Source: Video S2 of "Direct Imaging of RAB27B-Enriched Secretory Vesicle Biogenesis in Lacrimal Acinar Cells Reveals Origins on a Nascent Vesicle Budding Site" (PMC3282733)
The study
The authors express YFP-tagged Rab27b, a small GTPase associated with secretory vesicles, in cultured rabbit lacrimal gland acinar cells. These polarised tear-secreting cells regroup in culture into acinus-like clusters around a lumen. Carbachol makes vesicles fuse with the apical (lumen-facing) membrane, which lowers the stored vesicle pool. The authors use this to study the early steps of vesicle trafficking.

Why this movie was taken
It follows living cells after that stimulation. Cells received 100 µM carbachol for 15 min, were washed several times with fresh medium, and were then imaged for 60 min. No nocodazole (microtubule drug) is mentioned for this movie. Green is YFP-Rab27b, imaged by live confocal fluorescence at 37°C; single panel. Playback is about 270 times real time; no clock is printed. Scale bar 5 µm. A white asterisk is printed on the frames; in the paper's figures this symbol marks the lumen, but the movie caption does not explain it.

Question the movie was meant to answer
Where is YFP-Rab27b signal found in the cell during the hour after carbachol is removed, and does its distribution change?

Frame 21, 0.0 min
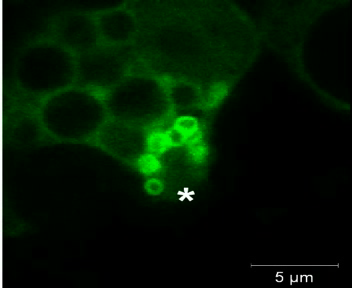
This lacrimal acinar cell makes tear proteins and stores them in large secretory vesicles beneath its apical membrane, which faces a lumen shared with neighbouring cells. From other work, Rab27b in its GTP-bound form anchors to the cytosolic face of mature vesicles and recruits effectors that help them dock and fuse. Carbachol triggers that fusion through muscarinic receptors, calcium and protein kinase C. The movie asks where Rab27b resides, and whether its distribution shifts, in the hour after the stimulus is washed out.

Even after 15 min of carbachol, the cell still holds a cluster of Rab27b-positive vesicles arched around the asterisk, presumably the lumen. Several appear as rings about 1 µm across with dim interiors, as expected for Rab27b on the limiting membrane around unlabelled cargo; other bodies look filled, perhaps because they are cut near their surface or tightly packed. These may be vesicles that escaped release or ones already re-formed; without a pre-stimulation frame, depletion cannot be judged.

Weaker, diffuse YFP-Rab27b fills the cytoplasm, probably a soluble pool that could supply new vesicles. It outlines much larger compartments, up to about 3 µm, that lack a bright Rab27b coat; their identity is uncertain. The adjoining cells express little or no reporter.

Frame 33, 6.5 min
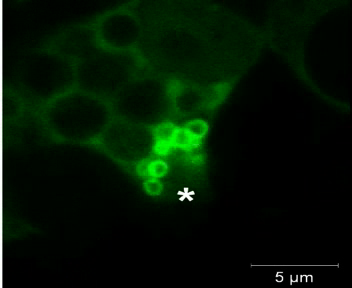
The Rab27b-positive vesicles stay gathered beside the presumed lumen but reshuffle within the cluster, with no clear sign of the pool emptying or refilling. The lowest vesicle barely moves, while the ring at the opposite end of the arc shifts only about 0.7 µm. That slow net movement suggests vesicles jostling while confined, probably by crowding and the apical actin network, though brief motor-driven runs could be missed between frames.

The filled body above the lowest vesicle resolves by about 3 min into a hollow ring with a fainter neighbour. This supports the earlier idea that solid bodies are vesicles cut near their surface or overlapping, so new rings here need not be newly made vesicles. The patch on the far arm of the arc fades, which could mean fusion, Rab27b loss or a move out of the focal plane; no ring is seen opening into the lumen.

The large dark compartments persist without a bright Rab27b coat, so they remain distinct from the labelled vesicles.

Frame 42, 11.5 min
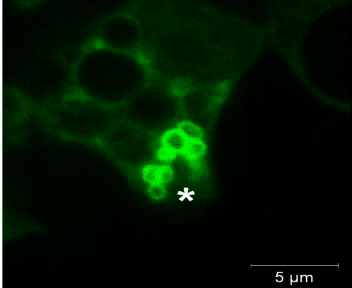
The Rab27b-positive vesicles stay packed beside the presumed lumen, again reorganising locally without clear depletion or refilling. In the upper group, the neighbouring bodies blur into one bright mass by about 8 min. From about 9.8 min, a thick-coated ring roughly 1.5 µm across stands out and persists, while the vesicle nearer the cell edge resolves as its own ring. Two vesicles may have fused with each other, since merging two of about 1.2 µm would give this size, but no shared opening is seen; a larger vesicle rising into focus would look the same.

Near the lowest vesicle, a faint neighbour brightens to match its partner. Rab27b recruitment could do this, but so could a move into the optical section.

Deeper in the cell, one large compartment becomes darker and sharper as another flattens and fades. Both still lack a bright Rab27b coat. Their rearrangement suggests the cell's contents are shifting through the focal plane, which favours caution about new vesicles.

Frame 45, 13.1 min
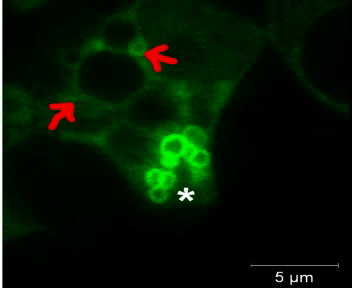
The cell may be starting to build Rab27b-positive vesicles away from the lumen. By 13.1 min, in the cytoplasm wedged between two large dark compartments, a diffuse Rab27b patch has faded and a faint ring about 1 µm across stands nearby. The authors' first arrow marks it. It matches the apical vesicles in size but has a much dimmer coat, so it is probably an immature vesicle beginning to recruit Rab27b from the cytosol. A weakly labelled vesicle entering the optical section, or cytosol around a small unlabelled organelle, would look similar, and one frame cannot separate these. At the second arrow, beside the largest compartment, the earlier patch spreads and dims, with no clear ring yet.

At the apical side, the upper vesicles shift about 0.3–0.6 µm toward the presumed lumen while the largest compartment stays put, so this is not whole-cell drift. The 1.5 µm ring remains intact and the topmost vesicle dims, with no visible opening into the lumen.

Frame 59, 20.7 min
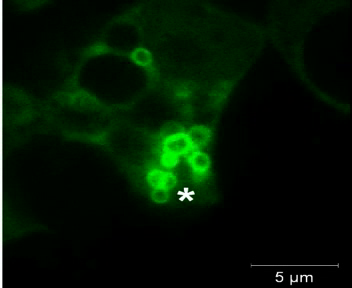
The cell now has a distinct Rab27b-coated vesicle deep in the cytoplasm, about 5 µm from the apical cluster. The faint ring at the first arrow gains a sharp coat about a quarter brighter by 19.6 min while staying about 1.1 µm across, and the large compartment beside it keeps its outline. The picture is frozen while the arrows are shown, and the cell differs across the freeze no more than between ordinary neighbouring images, so this sharpening took a single imaging step of roughly half a minute, not six. Rab27b could be recruited that fast, but the interior clears as the rim sharpens, which fits a labelled vesicle settling into focus at least as well. Over the last minute the vesicle slides about 0.35 µm along the compartment's edge, roughly toward the lumen, too short a step to call directed transport.

At the second arrow, Rab27b signal gathers again beside the largest compartment but forms no clear ring.

Near the lumen, the 1.5 µm ring flattens as a dim, domed neighbour appears behind it, suggesting crowding or overlap. The apical pool persists without visible release.

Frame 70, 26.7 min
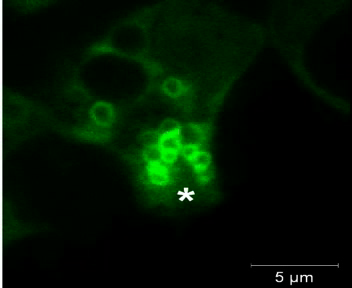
The cell now has two Rab27b-coated vesicles outside the apical cluster, and both have moved closer to it. The first vesicle leaves the largest compartment's edge and travels about 2.5 µm, mostly between 21.8 and 24 min at roughly 0.8 µm/min, then slows where diffuse Rab27b had already gathered. This is stronger evidence for lumen-ward transport than the earlier short slide. Intermittent motor pulling could explain it, as could displacement by shifting neighbours. Its coat dims on the way, so Rab27b does not simply accumulate as it travels, though defocus or bleaching could contribute.

At the second arrow's site, the patch resolves into a flattened outline at 21.8 min and a rounded 1.5 µm ring by 22.9 min, then drifts about 1.3 µm toward the cluster. That fits Rab27b recruitment at a forming vesicle or a labelled one entering focus.

Faint rings appear along the cluster's deep side, while the lowest vesicle fades and is gone by 26.7 min, leaving haze. It may have fused with the apical membrane, but focal loss fits equally.

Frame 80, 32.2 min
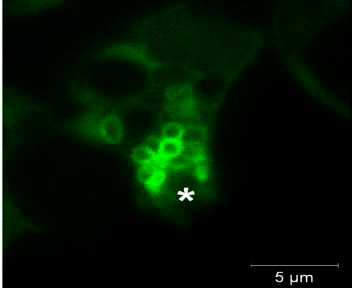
The cell's apical pool gains several clear Rab27b-coated vesicles along its deep side, but neither vesicle outside the cluster is seen joining it. The faint rings there sharpen by 28.4 min; one persists, while its neighbour toward the cell edge fades again by 32.2 min. Rab27b recruitment could explain the sharpening, but such come-and-go favours at least some movement through focus.

The smaller outlying vesicle loses its sharp coat between 26.7 and 29.5 min, leaving a diffuse patch. Rab27b may have dissociated, but the vesicle more likely left the optical section, since the largest compartment also shrinks and other dark compartments appear. The larger vesicle creeps about 1 µm lumenward and becomes oval, perhaps squeezed by the dark compartment emerging beside it, so motor transport is not required.

On the arm nearest the cell edge, two hollow vesicles give way to a compact body. Fusion with the apical membrane is possible, but no opening into the lumen is visible.

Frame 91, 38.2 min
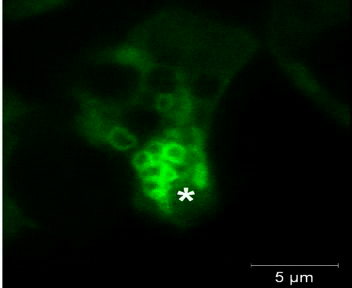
The cell again shows a small Rab27b-coated vesicle behind the apical cluster, while the larger outlier nearly reaches the cluster. A ring about 0.9 µm across emerges by 34.9 min from the diffuse patch roughly 2 µm behind the cluster and then hardly moves. It lies only about 0.7 µm from where the earlier small outlier blurred into that patch and is similar in size, so it may be the same vesicle back in focus. Rab27b recruitment onto a different, maturing vesicle remains possible.

The larger vesicle turns its long axis toward the cluster between 33.3 and 34.4 min, ending about 0.8 µm closer, then stalls beside it. Its tapered leading end could reflect motor pulling or squeezing past the dark compartment; no merger is seen.

At the cluster's deep edge, a small ring gives way to a dim one about 2 µm wide, which breaks up after 36 min and is lost by 38.2 min. Vesicle–vesicle fusion could contribute, but a larger compartment crossing the focal plane is likelier.

The clearest change is in the apical pool, which closes over the dim pocket between its two arms: Rab27b signal there roughly doubles by 38.2 min as hollow vesicles stack beside it, and the labelled arm extends alongside the asterisk. The labelled area is about a fifth larger than at the start. This suggests a fuller pool in this section rather than net release, though vesicles moving in from above or below would look the same.

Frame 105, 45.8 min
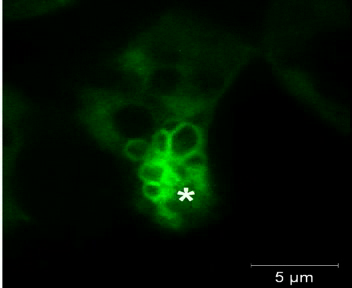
The cell's apical pool now includes an unusually large Rab27b-coated vesicle, about 2 µm across, at its deep edge. Its outline is faint at 42 min, blurs, then sharpens and brightens by 45.8 min. Rab27b recruitment fits, but so does entry into focus: a dim ring of similar size appeared there earlier, and many neighbours change together after 43.1 min. A bright 1.2 µm vesicle beside it disappears by 44.7 min. Fusion between the two could transfer Rab27b, but no neck is seen, and the large outline was already present, so fusion did not create it.

The larger outlier flattens beneath the dark compartment, then rounds up about 1 µm closer, now touching or nearly touching the cluster. This is slow arrival rather than clear motor-driven running, and no merger is seen. The small vesicle behind the cluster drifts about 0.5 µm lumenward and fades by 42 min, probably by leaving the section.

On the other side of the asterisk, the compact labelled arm becomes diffuse; release is possible but unproven. Labelled material now also reaches beyond the asterisk, and the apical edge of the section lies well over 1 µm farther out than at the start. The cell tip may be bulging toward the lumen, or the section may be passing through a different part of it. Either way Rab27b stays concentrated apically, and the fixed asterisk is becoming a poorer guide to where the lumen is.

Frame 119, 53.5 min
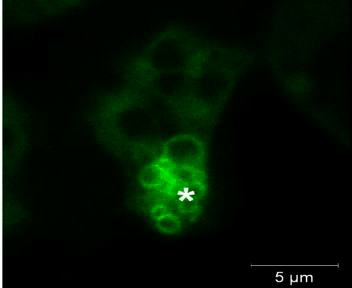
The cell keeps its Rab27b-coated vesicles packed in its apical tip, and they now lie on every side of the asterisk and under it. Beyond the asterisk, haze resolves into a ring about 1.2 µm across by 48.5–49.6 min that persists, and several small rings appear on the side where the labelled arm had become diffuse. Their return weakens the earlier suggestion of release there. No dark gap remains at the asterisk, where signal is several times that of the cytoplasm, and the labelled tip ends almost 2 µm farther out than at the start. The vesicles therefore fill the tip rather than ring an open lumen, which probably lies beyond it or outside this section.

The 2 µm vesicle stays intact as it settles about 0.7 µm lumenward, but its coat dims after 46.9 min. A smaller neighbour rounds up, then blends into the bright apical mass by 52.4 min. The cluster is probably compacting, although overlap could hide vesicle fusion.

The larger outlier flattens, fades and is gone by 50.7 min without visibly merging, so its delivery into the pool remains unproven. Dark compartments sharpen deeper in the cell at the same time, so movement through focus probably explains much of this turnover, though Rab27b exchange could contribute.

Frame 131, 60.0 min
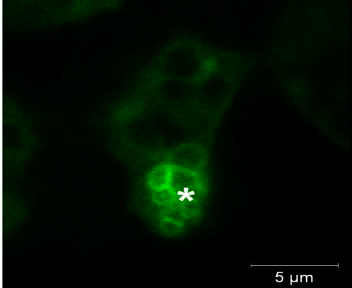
The cell ends the hour with Rab27b still concentrated on vesicles packed in its apical tip, around and beneath the asterisk. The bright mass at the cluster's deep side resolves from 57.8 min into separate hollow vesicles, and by 60 min a ring about 1.3 µm across abuts a wider one beside the asterisk. Their bright shared border probably reflects two apposed coats, so the earlier blending of vesicles here need not have been fusion.

The 2 µm vesicle keeps its outline but settles about 0.5 µm lumenward, and its coat loses about a quarter of its brightness after 55.6 min. The brightly labelled part of the pool shrinks by roughly a third as well. The cytoplasm dims in places but hardly changes elsewhere, so bleaching alone is a poor explanation. Rab27b could be dissociating or vesicles leaving by release, but neighbouring cells' outlines shift too, so a change of focus is likelier. The small ring beyond the asterisk fades without a visible opening.

Deep in the cell, a Rab27b patch tightens beside a dark compartment without forming a ring. Overall, the movie supports a persistent apical pool with occasional labelled vesicles deeper in the cell; their formation there and delivery to the pool remain plausible but unproven.

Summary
Lacrimal acinar cells store tear proteins in apical vesicles. From other work, GTP-bound Rab27b on these vesicles recruits effectors for docking and fusion. After carbachol washout, this cell still holds ring-shaped Rab27b-positive vesicles beside the presumed lumen, with weaker signal in the cytoplasm (0 min). They reshuffle slowly within the cluster. Deeper in the cell, a faint ring appears beside a large unlabelled compartment at 13.1 min and has a sharp coat in the next image, labelled 19.6 min because the picture is frozen in between. It moves about 2.5 µm toward the cluster, and a second ring forms or enters focus by 22.9 min. The first blurs into a patch by 29.5 min; a small ring close by from 34.9 to about 40 min may be the same vesicle. The second reaches the cluster's edge around 45.8 min, then fades by 50.7 min without a visible merger. Meanwhile labelled vesicles fill the dim pocket in the apical arch (32–38 min), a vesicle about 2 µm across sharpens (45.8 min), and the labelled tip extends about 2 µm outward over the hour. The pool then dims (46–60 min). No vesicle is seen opening into the lumen.

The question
The movie answers partly. Rab27b stays concentrated on vesicle membranes at the apical end throughout the hour (0, 13.1, 26.7, 45.8 and 60 min), with a weaker cytoplasmic pool. Its distribution does change: coated vesicles appear away from the cluster (13.1–26.7 min) and two move toward it, while the labelled apical area in this section is steady at first, grows by about a fifth by 38–44 min and then falls below its starting size. This fits Rab27b joining new vesicles before they reach the apical region and a partly refilling pool. However, rings sharpen within one or two images, compartments and neighbouring cells change outline, and no outlier visibly joins the pool, so a section shifting through the cell could explain much of this. One cell, without its own pre-stimulation or unstimulated comparison, cannot show that carbachol caused these changes.

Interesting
1. Rab27b patches beside a large unlabelled compartment precede rings at two sites (13.1–22.9 min). Such compartments could be sources of new vesicles or merely neighbours that confine cytosol. Confidence is low. Fast 3D imaging with Golgi, endolysosomal and lipid-droplet markers, plus a GDP-locked Rab27b mutant, would test this.

2. Some apical vesicles are unusually large, about 2 µm across (dim at 34–38 min, sharp at 45.8 min) against roughly 1 µm at the start. In the same cell type, vesicles carrying the related Rab27a appear to fuse with each other and enlarge during carbachol, peaking at 12 min (PMC7914720), but this one appears long after washout. Vesicle fusion or incomplete condensation are both possible. The size is fairly certain in this section; the cause is not. Photoactivating cargo in single vesicles would reveal content mixing, and electron microscopy would check sizes.

3. Rab27b coats differ in brightness between vesicles, and the 2 µm vesicle's coat loses nearly half its brightness while its outline persists (45.8–60 min). Much of the cytoplasm hardly dims, so bleaching alone is unlikely; Rab27b may leave ageing vesicles, but defocus is likelier. FRAP on single vesicles, alongside a second membrane marker in 3D, would separate these.

